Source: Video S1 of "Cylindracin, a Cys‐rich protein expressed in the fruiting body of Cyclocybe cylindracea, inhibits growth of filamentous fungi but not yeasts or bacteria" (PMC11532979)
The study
The authors cloned a gene for a small cysteine-rich protein, Cc-PRI3, from the edible mushroom Cyclocybe cylindracea. They made its C-terminal cysteine-rich domain, Cc-PRI3(37–95), as a recombinant protein in yeast and tested what it does to fungi, yeasts and bacteria.

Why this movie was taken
It follows live hyphae of the filamentous fungus Aspergillus nidulans (strain FGSC A4 in the study) in medium containing 0.1 mg/mL Cc-PRI3(37–95), 3% dry bouillon, 2% glucose and propidium iodide (PI; 1.4 µM in the methods, 1.4 mM in the caption). PI does not cross intact membranes; it enters cells with a compromised membrane, binds nucleic acid and fluoresces (red). The grey image appears to be transmitted light; its mode is not stated. Single panel, Keyence BZ-X800 microscope, one image every 30 min for 24 h. No clock or scale bar is visible in the supplied frames, and no untreated control is shown in them.

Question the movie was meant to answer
During growth with the protein present, does PI staining of the hyphae change, and if so where and when?

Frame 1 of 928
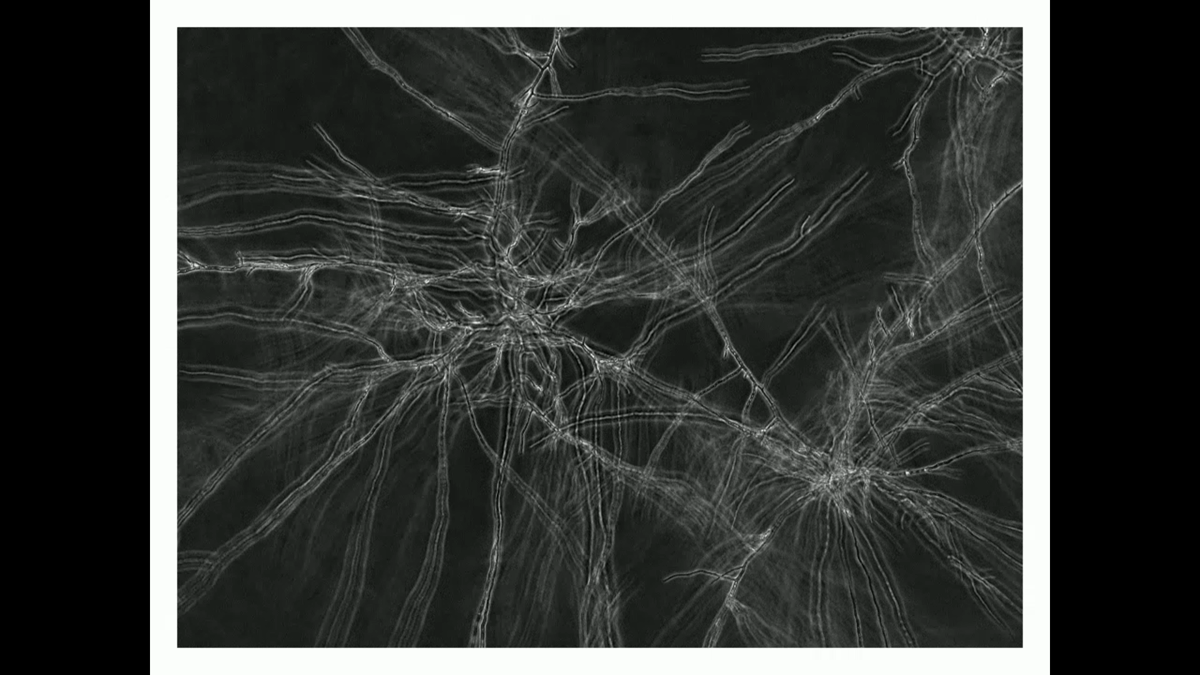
Several young mycelia of *Aspergillus nidulans* already share the field: hyphae radiate from at least three dense centres, each probably one germinated conidium or a clump of them. Other work shows that each hypha is a walled tube that extends only at its tip, where secretory vesicles deliver membrane and wall-building enzymes while turgor stretches the new wall. Behind the tip, perforated septa divide the tube into multinucleate compartments that share cytoplasm, and lateral branches start new tips. The frame fits this plan, with long leading hyphae, short side branches along older trunks and several free ends in open medium. Neighbouring colonies already interlace, and the blurred hyphae lie above or below the focal plane, so the network is three-dimensional.

The experiment asks whether Cc-PRI3(37–95) makes these cells permeable. An intact plasma membrane keeps PI out; if it fails, PI should reach nucleic acid and light up the affected compartment, while plugged septal pores could spare its neighbours.

No hypha shows evident PI signal now, even in the crowded centres, so widespread permeabilisation is not detectable at the start. The hyphae look continuous and unbroken, but one still frame cannot show whether their tips are growing, and absence of PI alone does not prove health.

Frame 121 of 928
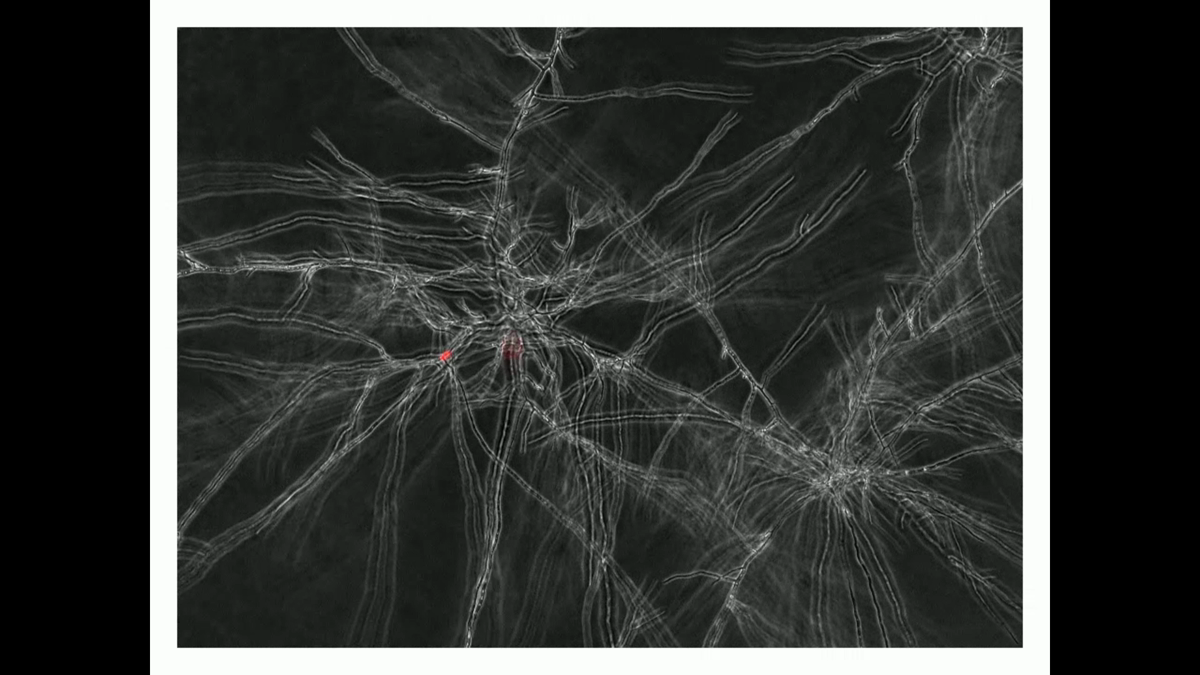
Membrane integrity has now failed in a few cells of the left-hand colony, in its old interior rather than at its growing edge. PI first shows as a faint point where several hyphae converge beside the colony centre, then brightens into a compact spot as a second, diffuse patch appears in the centre itself, probably from a cell out of focus. The brightening fits PI continuing to enter and bind nucleic acid. The hyphae leading away from the spot stay dark, so the damage is local; Woronin bodies plugging the septal pores could confine it to one compartment, but septa are not resolved here.

The free tips in open medium barely advance, although some hyphae shift sideways. Extension therefore seems slow or stopped in these hyphae before most show any PI, perhaps because the protein restrains growth without opening the membrane. Without an untreated control, ageing, crowding or culture conditions could also explain either change.

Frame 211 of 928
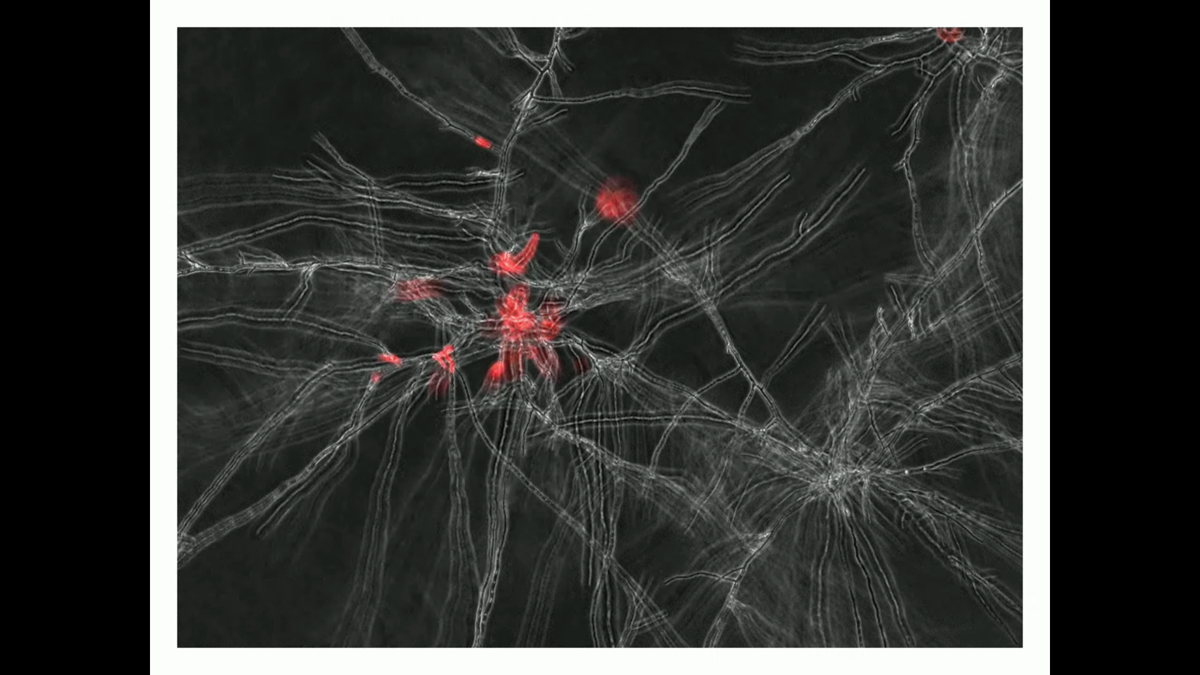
Membrane failure is now spreading through the colony interiors, slowly at first and then much faster. In the left-hand colony, a second patch joins the first in the centre. Then many compartments take up PI in quick succession, in the centre, at the nearby convergence point and in short branches around it. The centre of the upper-right colony also becomes PI-positive, so the failure is not peculiar to one colony.

New signal mostly arises as separate short segments rather than one travelling front, including an isolated segment on a hypha near the upper trunk. That fits compartments failing individually, with plugged septa probably limiting spread, although adjoining arms at the convergence point do light up later. The diffuse patches are probably out-of-focus cells.

Long leading hyphae and their free tips remain PI-negative yet barely extend. Older compartments may be more vulnerable, or exposed longer, but ageing remains possible. The equally dense lower-right colony is still dark, so crowding alone seems insufficient.

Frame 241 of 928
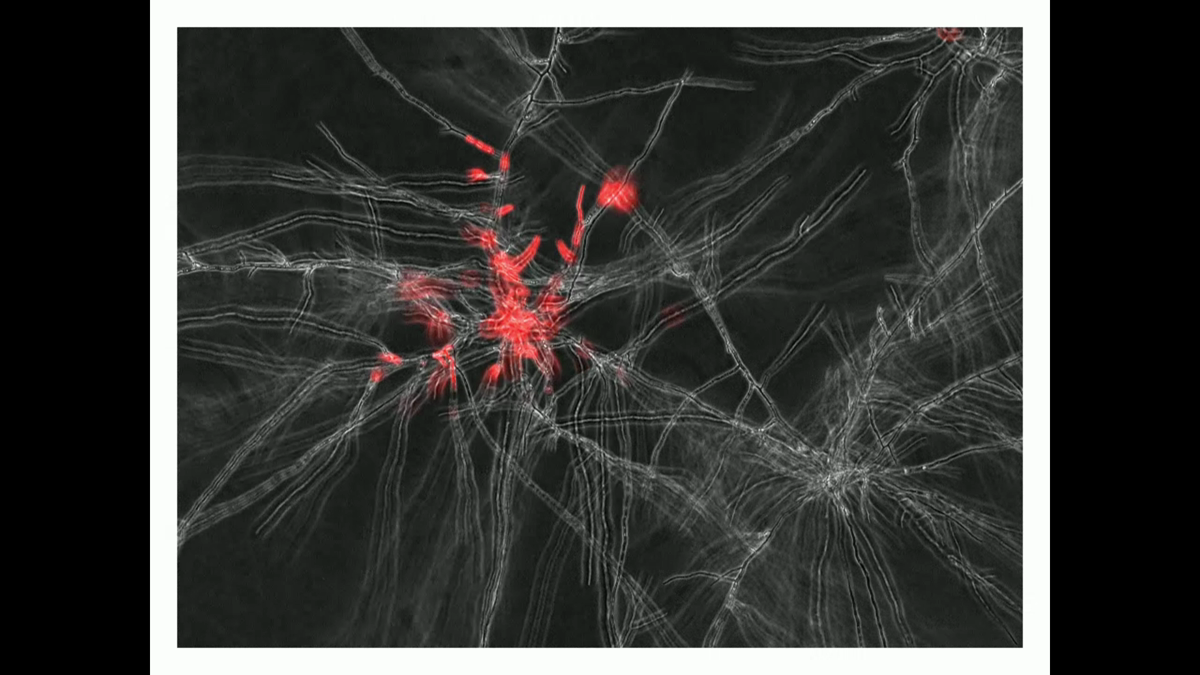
Membrane failure is now moving outward from the left-hand colony's centre into the trunk and short branches around it. Patches in the core merge as more compartments take up PI, and new PI-positive segments appear along the upper trunk. There the isolated segment gains a stained neighbour on its own hypha, next to a newly stained stretch of trunk. Adjoining compartments may be failing in turn, through leaky septal pores or shared age and exposure, but dark stretches between other segments still argue against one continuous front.

A short branch beside the centre lights along most of its length, apparently to its free end, so short branch tips are not spared. The change arrives abruptly, but with an image only every 30 min the order of failure within it is lost.

Long leading hyphae remain mostly dark; one swings sideways without clear extension. The upper-right colony barely changes and the lower-right centre stays PI-negative, so colonies differ in timing or susceptibility.

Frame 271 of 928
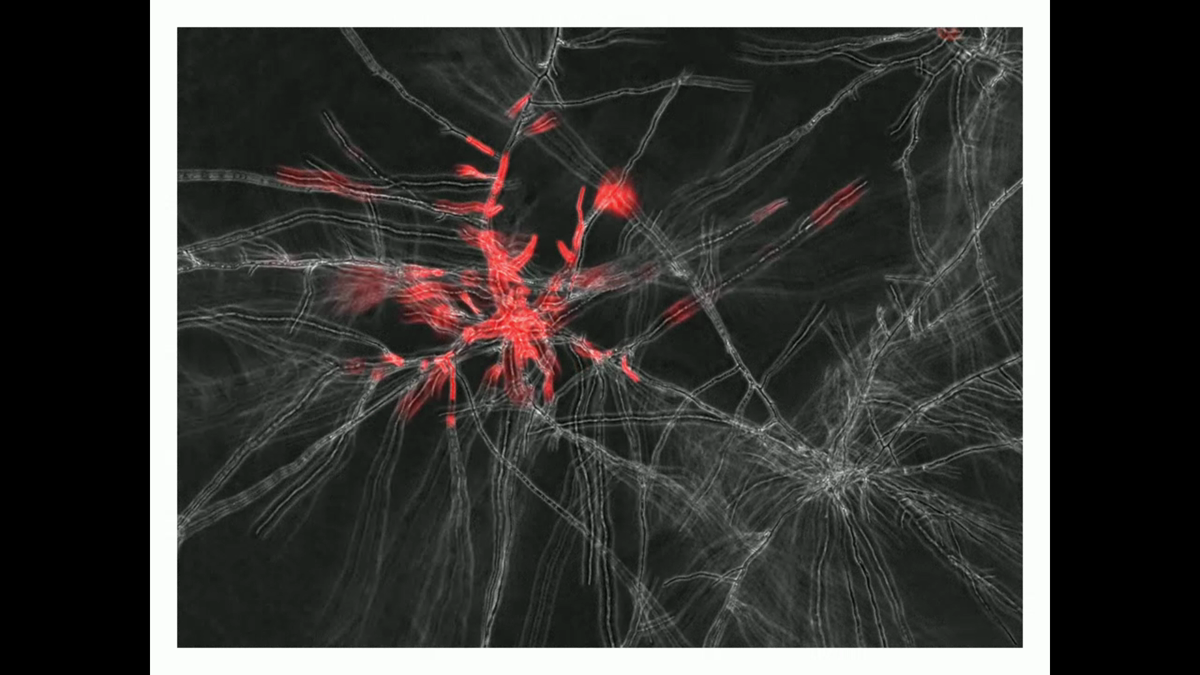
Membrane failure now reaches the long leading hyphae, which had stayed mostly PI-negative. Two hyphae reaching out from the left-hand colony into open medium take up PI near their free ends, and one keeps a largely dark stretch between its end and a stained segment nearer the colony. On the opposite side, outlying hyphae stain partway along their length. PI creeping outward from the core would light the intervening compartments first, so these distal compartments probably failed independently. This weakens the idea that age alone sets vulnerability, although the oldest region still failed first and most densely.

Closer in, compartments between earlier segments fill, making the upper trunk nearly continuous, and PI appears farther up around its branch point. Some stained segments still end abruptly, consistent with plugged septa.

The newly stained tips do not clearly extend, so growth had probably stalled before their membranes failed. The lower-right colony remains dark and the upper-right barely changes, so any shared exposure to the protein is still not producing synchronous failure.

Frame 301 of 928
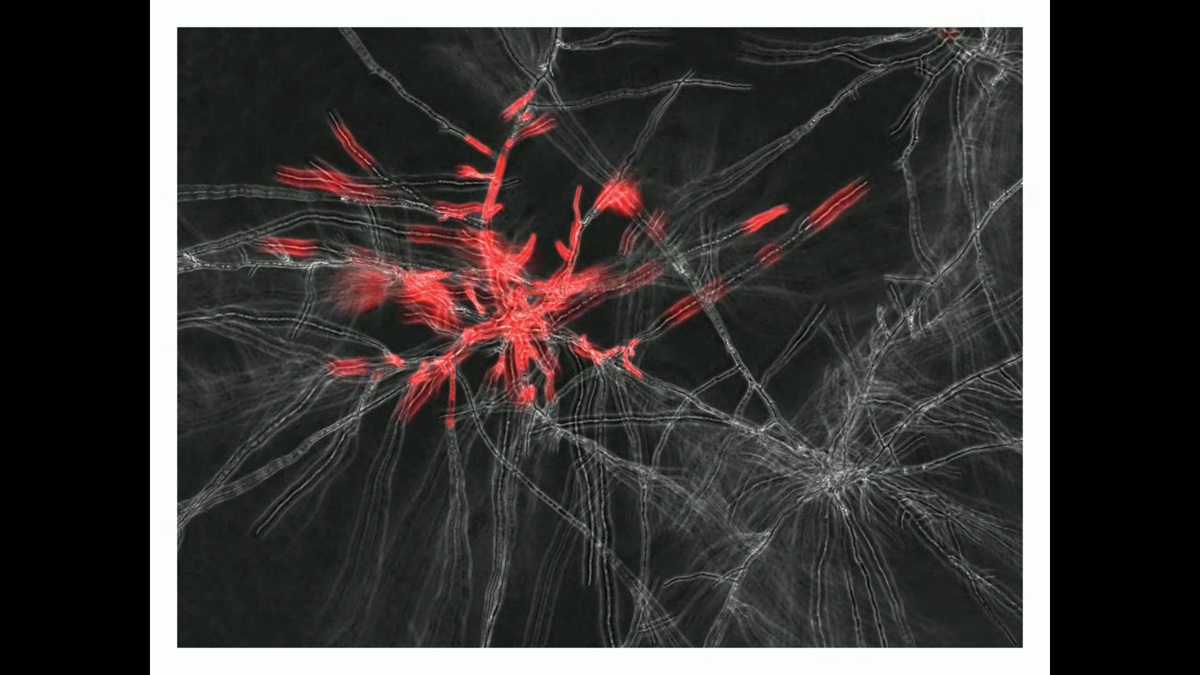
Compartments that had just begun to leak are now filling with PI while others join them, so membrane failure is both deepening and spreading in the left-hand colony. The faint segments near the ends of outlying hyphae become strongly stained between one image and the next. This fits a membrane breach followed by continued PI entry and binding to nucleic acid, probably over tens of minutes to an hour.

On the long hypha in open medium, a separate patch now marks the stretch between its stained end and its inner segment, which has lengthened. An outlying branch on the opposite side stains just behind its tip while its base stays dark, again favouring independent failure over outward flow from the core. Nearer the centre, radiating hyphae and deeper cells by the convergence point also become positive.

Stained hyphae keep their tubular outlines, so walls apparently persist without obvious bursting, and free tips still do not clearly extend. The lower-right colony remains PI-negative. The upper-right core is losing its early signal instead of spreading it, now well under half its brightest level, so the few cells that failed there may already be losing nucleic acid, although focus could contribute.

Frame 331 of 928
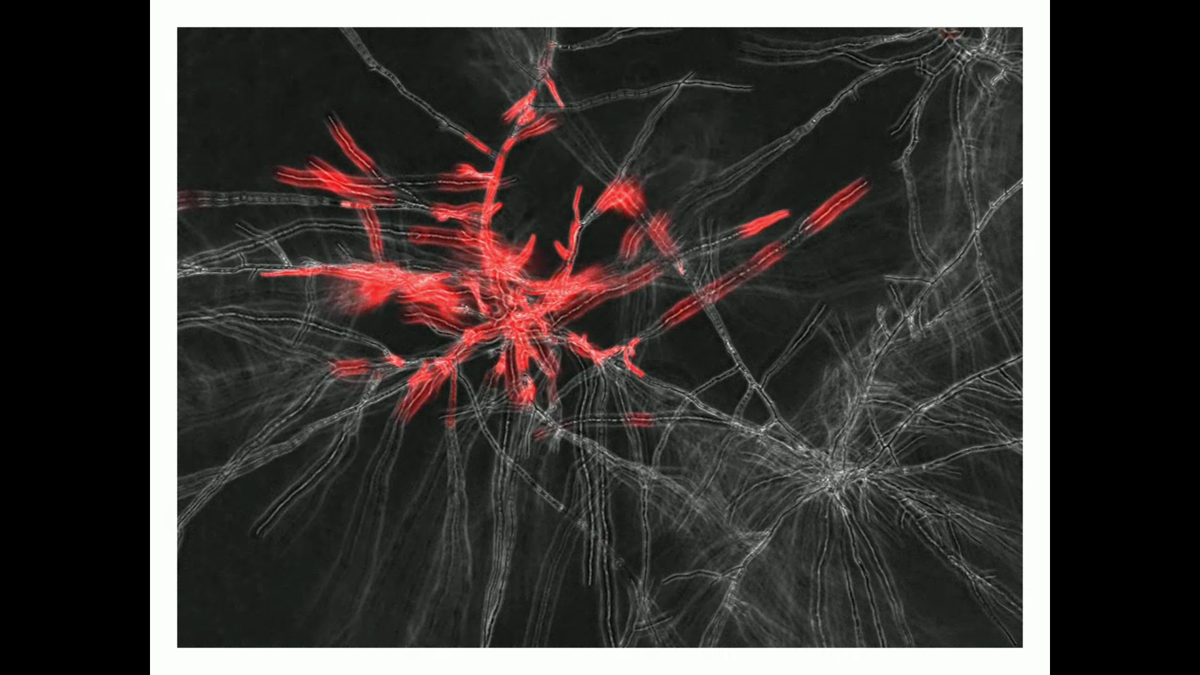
Membrane failure continues outward, as abrupt gains on hyphae around the left-hand colony within a single imaging interval. On the long hypha in open medium, PI now fills most of the gap between the inner segment and the separate patch, so neighbouring compartments that failed at different times are joining up. A cross-branch on the opposite side stains along its length, as do short segments beyond the upper trunk and a stretch of the long hypha that passes from the upper trunk to the lower-right core, whose parent colony is unclear. Isolated segments also appear below the core, toward the lower-right colony, and faintly on an outlying hypha, again favouring independent failures.

Some apparent gain is movement: a stained bundle on the outer side has shifted and sharpened, probably coming into focus. One unstained hypha below the core now fades partway along its former path, perhaps through defocus rather than breakage.

The lower-right core remains PI-negative, and the upper-right core has lost most of its early signal, so the colonies still differ in timing or susceptibility.

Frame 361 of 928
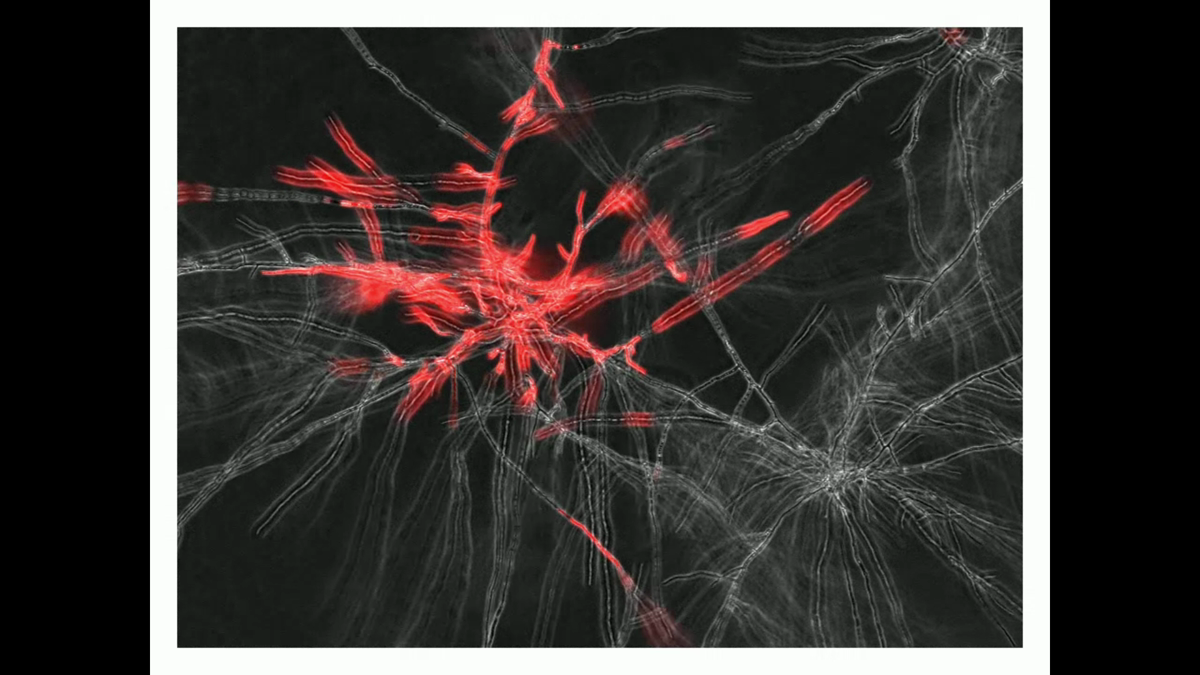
Membrane failure reaches new, distant compartments while gaps near the left-hand colony's core close, all within one imaging interval. The clearest case is a long hypha running outward below the core: a far stretch takes up PI while the part joining it to the colony stays dark, again favouring independent failure. The staining begins where this hypha had seemed to fade, so breakage now looks unlikely. That compartment may have lost contrast before PI entered, although a focus shift could do the same.

On the side facing the upper-right colony, a left-hand hypha swings aside and stains partway along, its free end still dark. PI also fills stretches of the upper trunk and of the long hypha between that trunk and the lower-right core. One early segment beside the trunk dims, perhaps as nucleic acid degrades or PI bleaches, so weaker signal need not mean membrane repair.

The upper-right core regains PI about fourfold after nearly losing it, which fits newly failing cells there, though refocusing could add to it; the lower-right core remains PI-negative.

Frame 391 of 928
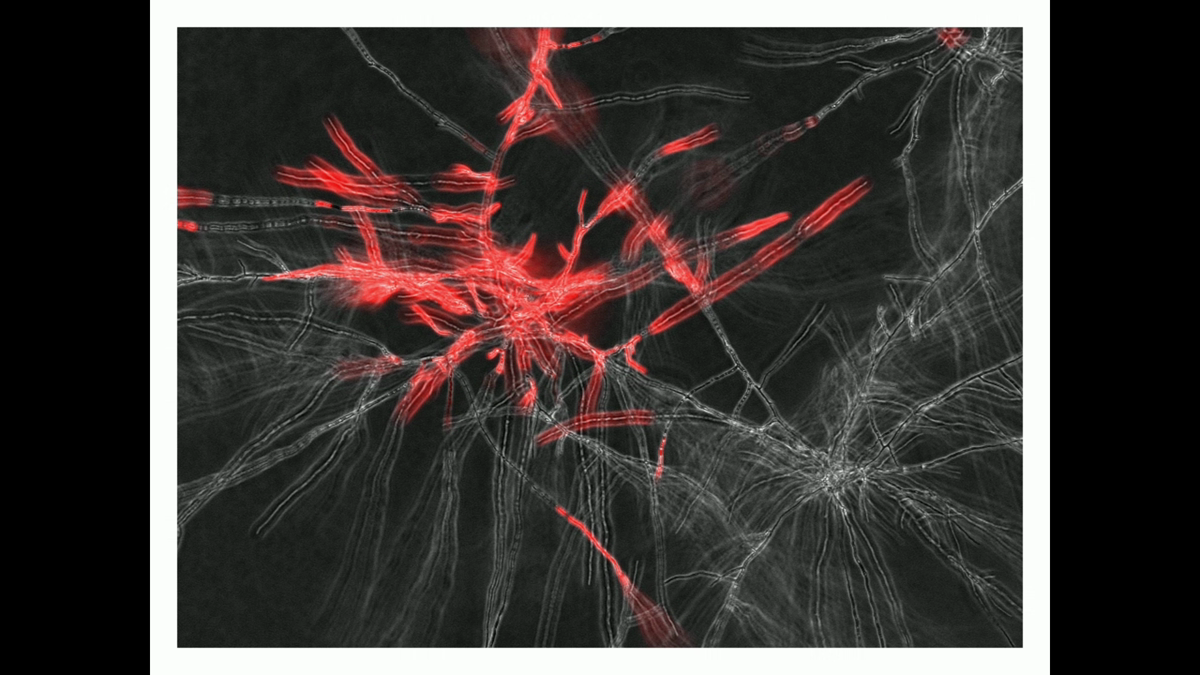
Membrane failure now reaches the outer hyphae of the upper-right colony, whose visible PI had been confined to its core and whose core itself brightens about twofold. On its long hypha pointing toward the left-hand colony, two short segments far from the core take up PI and the stretch beyond them stains weakly, while the part leading back to the core stays dark. This again suggests independent failure, now in a second mycelium. A diffuse patch near its outer end is probably an out-of-focus cell.

In the left-hand colony, the hypha that swung toward the upper-right colony now stains to its free end, where PI had previously been limited to a segment behind the tip. The gap along the cross-hypha below the core fills, and a faint point on a nearby short branch becomes a stained segment. These gains suggest that neighbouring compartments often fail within the same imaging interval, or that PI leaks through imperfectly plugged septa. The early segment beside the trunk dims further. The lower-right core remains PI-negative.

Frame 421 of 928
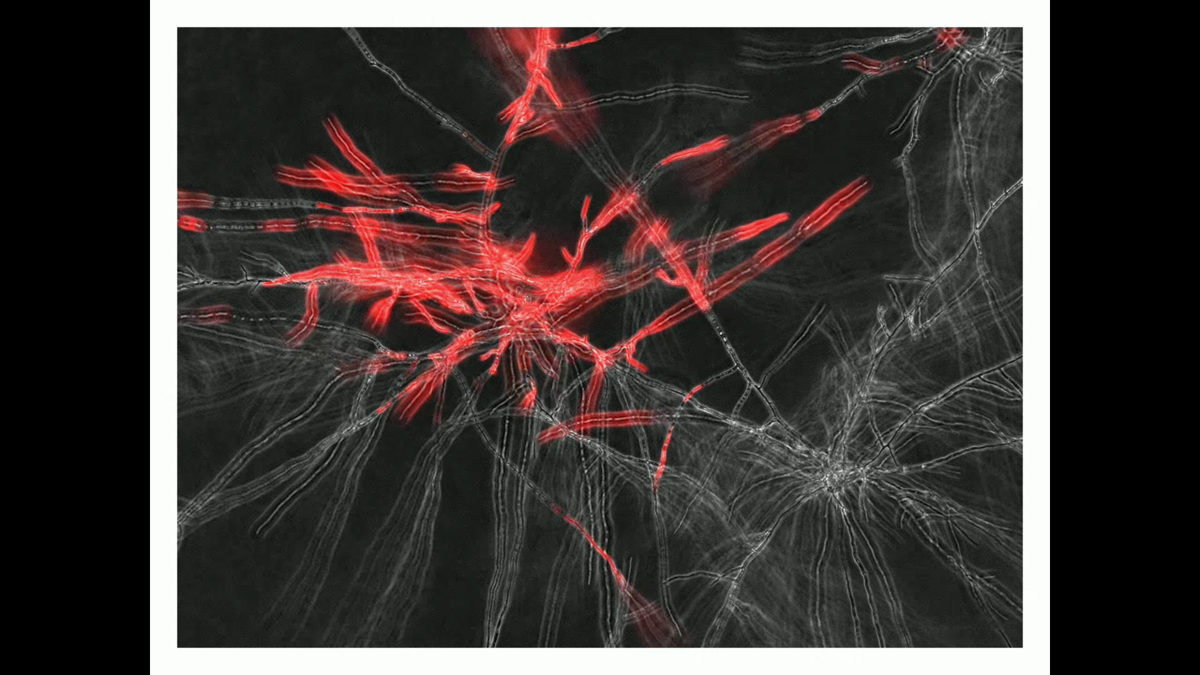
Membrane failure is now extending through both affected mycelia, including whole side branches. In the upper-right colony, PI spreads strongly toward the outer end of the long hypha that had stained weakly there, linking up with the diffuse patch, so that patch probably belonged to this hypha or one beside it. A separate branch near its core also becomes positive, while much of the hypha between these sites stays dark, so this colony is failing at several places.

In the left-hand colony, PI fills a long stretch of an outer parallel hypha and a previously dark side branch to its free end, within one imaging interval. An isolated outlying segment appears too, as does one on a thin hypha toward the lower-right colony; its parent mycelium is unclear. That colony's core remains PI-negative.

Loss of PI is now visible beside these gains. The lower part of the left-hand centre, among the first regions to fail, drops by about a third while its hyphae keep their outlines, and the far segment below the core dims sharply. Nucleic-acid degradation, bleaching or defocus could explain this, so it is not evidence of repair.

